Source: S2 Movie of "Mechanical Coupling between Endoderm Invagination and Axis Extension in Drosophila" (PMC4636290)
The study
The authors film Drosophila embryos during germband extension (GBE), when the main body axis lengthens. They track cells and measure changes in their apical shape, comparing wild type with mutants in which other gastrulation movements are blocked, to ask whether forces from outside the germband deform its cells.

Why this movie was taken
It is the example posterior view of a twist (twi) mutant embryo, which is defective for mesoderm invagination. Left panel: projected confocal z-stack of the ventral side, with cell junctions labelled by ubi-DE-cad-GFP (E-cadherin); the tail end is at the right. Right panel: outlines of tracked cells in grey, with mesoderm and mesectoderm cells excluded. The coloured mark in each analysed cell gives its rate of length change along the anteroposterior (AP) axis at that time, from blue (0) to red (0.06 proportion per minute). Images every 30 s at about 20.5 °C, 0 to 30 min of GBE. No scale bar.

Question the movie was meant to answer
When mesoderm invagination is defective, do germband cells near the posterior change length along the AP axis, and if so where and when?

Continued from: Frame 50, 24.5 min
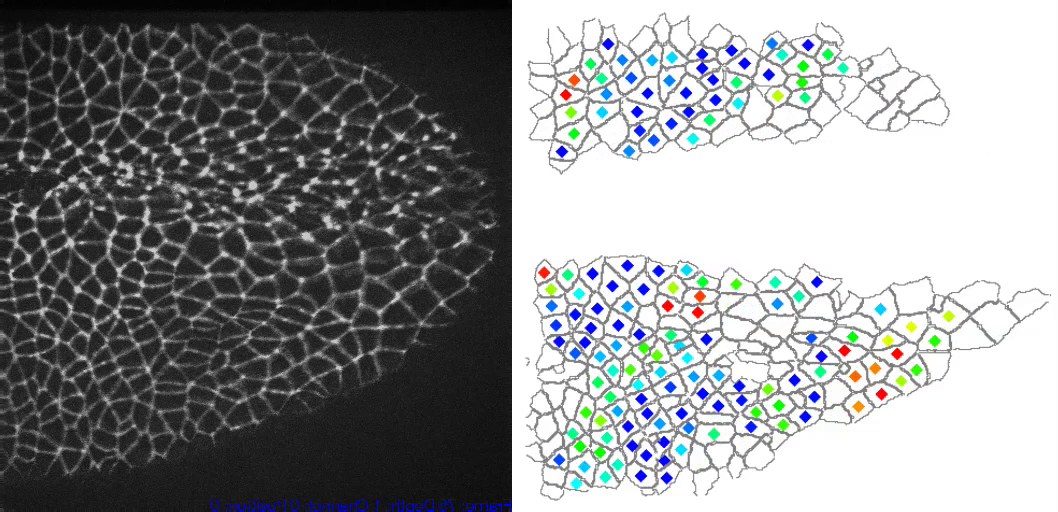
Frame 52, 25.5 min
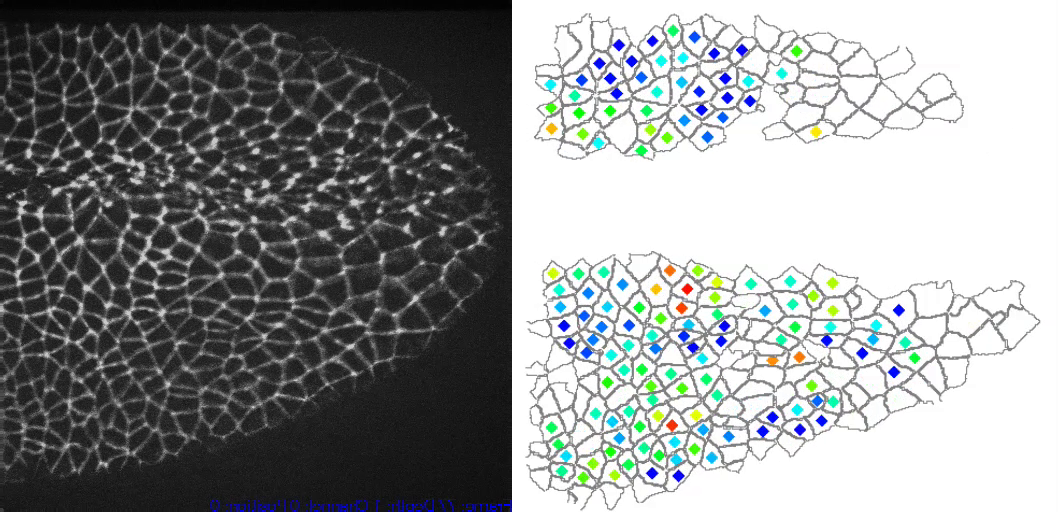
The brief speed-up at the tail has ended, which weakens the case for a renewed pull from that end. On the main flank, the tail cluster, mostly at 3-6% per minute at 24.5 min, drops to roughly 0.5-3.5% by 25 min and to between the floor and about 3% by 25.5 min. On the less-covered flank, the posterior cells fall almost together to the floor or just above at 25 min. Only three are measured there at 25.5 min, so their higher rates show little.

Lengthening instead rises ahead of the tail. Many anterior cells of the main flank, especially lateral ones, climb from near zero at 25 min to about 2-4%, and a medial patch regains 5-6%. This fits local contractility and rearrangement, although tracking error probably contributes to such quick swings.

The E-cadherin outlines still drift tailward, faster near the tail than ahead of it, so the tissue keeps lengthening without an organised posterior stretch of its cells. Tail-most ectoderm cells remain broad polygons, while cells just ahead of them are still about 1.5 times as long as wide. The mesoderm shows no furrow apart from the anterior pit.

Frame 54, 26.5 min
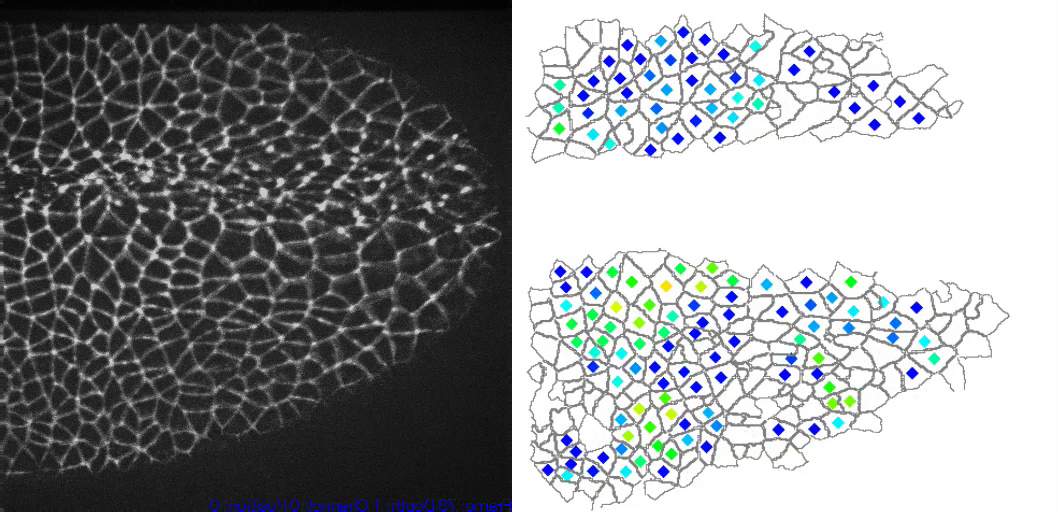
The less-covered flank has nearly stopped lengthening along AP, and its tail end is now measured well enough to show this. All eight or so analysed posterior cells sit at the floor at both 26 and 26.5 min, so the higher rates from three cells at 25.5 min did not reflect a sustained pull. Further forward, most cells are at or below about 2% per minute, with about 3% only near the anterior edge.

On the main flank, anterior-medial cells keep lengthening at about 2-4%, while a band behind them falls to the floor by 26.5 min. The posterior-medial patch slows too, and tail cells range from zero to about 2.5%. A few anterior lateral cells reach the maximum at 26 min, but they border a region where tracking breaks up, so error is likely.

The tissue still drifts tailward and lengthens without an organised stretch. Intercalation probably contributes: in the anterior lateral part of the main flank, AP neighbours separate at two places and cells on either side meet at another. Floor values may hide shortening. The mesoderm shows no furrow apart from the pit at its anterior end.

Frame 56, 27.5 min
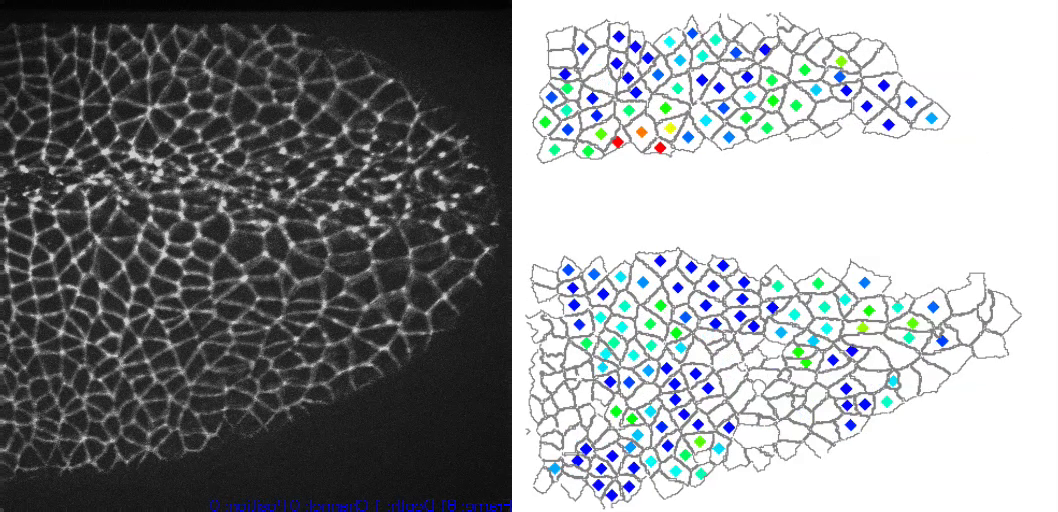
Lengthening on the less-covered flank restarts ahead of the tail. A small group beside the midline reaches about 6% per minute at 27 min and stays mostly at 4-6% at 27.5 min, while several cells between it and the tail reach 3-4%. The near-stop at 26.5 min was therefore a pause except at the tail, where cells remain at the floor or about 1%, arguing against a renewed posterior pull. The fastest cells border the crowded midline junctions, so outline errors may inflate their rates.

The main flank changes differently: cells nearest the midline in mid-germband slow to the floor, while posterior-medial cells rise to about 2-3.5%. The tail-most cells are not measured at 27.5 min.

On the less-covered flank, E-cadherin junctions converge on at least two rosette-like vertices, each shared by about six or more cells. In wild type, rosettes can mediate intercalation, so local rearrangement is plausible, but neither resolves here. The mesoderm shows no furrow apart from the pit at its anterior end.

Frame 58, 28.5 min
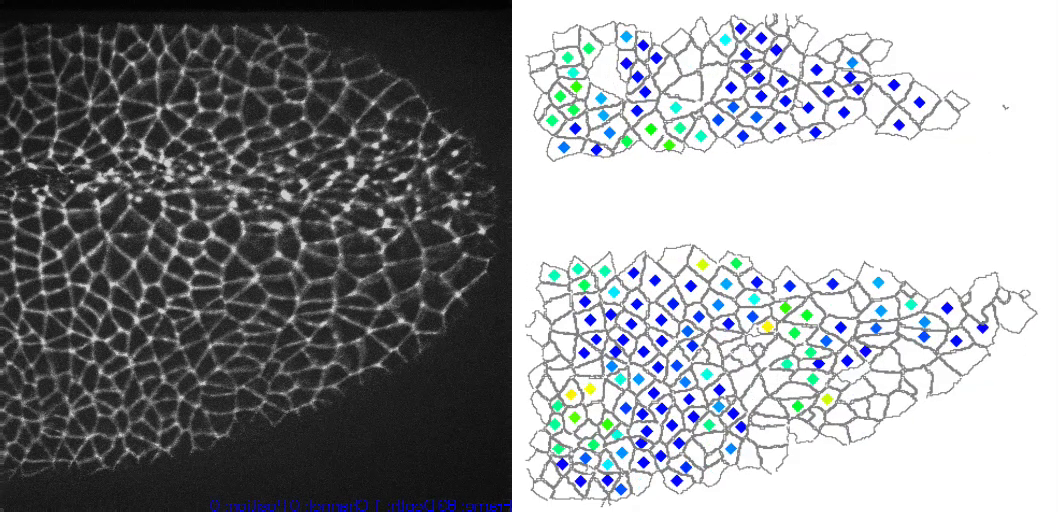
The less-covered flank slows again, this time from behind the midline group to the tail. The 3-4% per minute rates behind the fast midline group drop at 28 min, and by 28.5 min nearly every analysed posterior cell sits at the floor. The midline group itself falls from 4-6% to about 2-3.5%, so its peak was a brief local pulse or outline error. Anterior cells instead rise to about 2-3.5%.

The main flank shows the same lack of shared timing. A broad mid-germband region is mostly at or near the floor, while an anterior lateral cluster speeds up to about 3-4% and a posterior-medial patch holds at about 2.5-4%. The re-measured tail-most cells are at the floor, giving no sign of a late pull from the posterior end.

The rosette-like vertices persist as they drift tailward, so no neighbour exchange is completed there. Floor values may still hide AP shortening, and the mesoderm shows no furrow apart from the pit at its anterior end.

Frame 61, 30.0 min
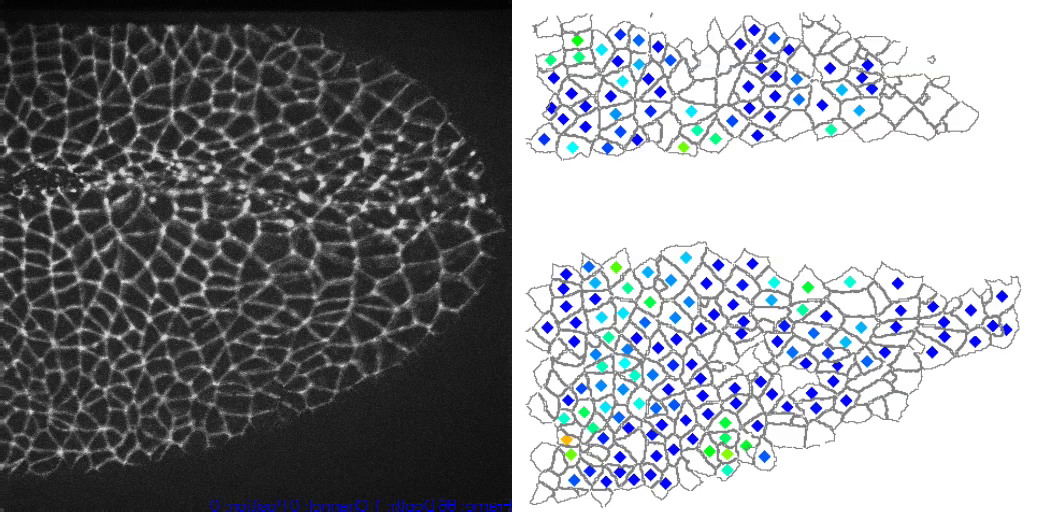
The posterior germband ends this 30-minute window with almost no AP lengthening, while tailward drift continues at about half its peak speed. On the main flank, the posterior-medial patch falls from about 2.5-4% per minute to near the floor by 29.5 min. A few cells nearest the midline recover to 2-3% by 30 min, but cells closer to the tail stay at the floor. Tail-side cells on the less-covered flank also stay mostly there, with only a few reaching 1-2.5%. The tissue itself still lengthens slowly, at roughly 1.5% per minute on both flanks, while its cells lengthen at 0.5% or less, which fits slow rearrangement.

Anterior cells on both flanks pulse instead: some main-flank cells reach about 6% at 29.5 min, then mostly fall back by 30 min, probably through local contractility plus tracking error at the edge. The rosette-like vertices drift tailward without clearly resolving. The midline strip is now a third to a half narrower than at 8 min, and the pit at its anterior end has drifted further into view.

Across the movie, posterior stretch rose, spread forward until about 10 min and faded by about 19 min, without a continuous mesoderm furrow. AP neighbours began to separate mainly from about 10 min onward, so intercalation became visible after the stretch had built up. That fits a transient pull from the tail end, probably the posterior midgut, although the source was never in view.

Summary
The germband is an epithelial sheet whose E-cadherin junctions can transmit tension between cells. In wild type, myosin-driven intercalation lengthens it while mesoderm and posterior midgut invagination can load it from outside. In this twist mutant, the mesoderm formed no continuous furrow, yet compact posterior cells (AP/DV ratio about 0.8-1.0) became drawn out along AP, to about 2 by 12-17 min. Weak, posterior-biased lengthening appeared by 1.5-4 min. From 4.5 to 8 min it strengthened at the tail and spread forward, with many cells at or above 6% per minute, and it reached furthest around 10 min. The fast zone then contracted tailward and declined from 12.5 min; the gradient was gone by about 16 min on the main flank and 18-19 min on the other. Up to 12 min, cell lengthening accounted for nearly all tissue lengthening. From about 10 min, AP neighbours separated and cells on either side met between them, and by 16-24 min main-flank tissue lengthened at about 4% per minute while its cells lengthened at only 2%. Later cell lengthening came in local, asynchronous pulses, and by 30 min most posterior cells were near the floor. From about 20 min, tail cells on the main flank became broad polygons by widening across the axis, without abrupt recoil. A transient pull, probably from the posterior midgut, fits the early order; intercalation probably supplied more of the later extension.

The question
Yes: posterior germband cells lengthen along AP although mesoderm invagination is defective. Lengthening is strongest near the tail and graded forward, builds from about 4.5 min, extends past mid-germband by about 10 min and is over as a gradient by 16-19 min. The 8-12 min frames show this best; 0 min gives the unstretched start, 16 min the decline and 30 min the near-stop. The movie clearly answers whether, where and when for this embryo. It answers the cause only partly: the midgut is out of view, and the scale hides shortening and rates above 6% per minute. The matching movies help. The wild-type embryo shows a similar posterior peak at 10-14 min. A Kr embryo peaks at about 6% per minute in its posterior third, but a Kr; tsl embryo, defective in the terminal patterning that tsl supports (PMC4640135), reaches only about 3.7%. These are single embryos, but they support a posterior source. Later work on more embryos found AP cell elongation higher in twist than in wild type, with a more pronounced posterior gradient (PMC11081494).

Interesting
1. The midline strip, probably mesoderm and mesectoderm, narrows by a third to a half between 8 and 30 min and gathers bright E-cadherin spots, and a dark pit opens at its anterior end from about 20.5-21.5 min. Some contractility is known to remain in twist mesoderm and to narrow it (PMC11081494), so residual apical constriction is likely; compression by the flanks is possible too. The narrowing and spots are clear; whether the pit is a true fold is uncertain. Imaging myosin II with a membrane marker in cross-section, and in twist snail double mutants, would test it.

2. Tail cells lose their AP-drawn shape mainly by widening dorsoventrally, at up to about 10% per minute at 20-22 min, and posterior cells end with apical areas about 30% larger than at the start. Lasting apical expansion, sideways tension from the narrowing midline, or flattening of the curved surface could explain this. I am fairly sure of the shape change and unsure of the cause. Three-dimensional cell volumes plus laser ablation along both axes would separate these.

3. The flanks stop out of step, and late pulses are local. This could reflect uneven force transmission or independent myosin pulses, but tracking error is a serious alternative, so confidence is low. Myosin imaging, repeat segmentation and more embryos would test it.

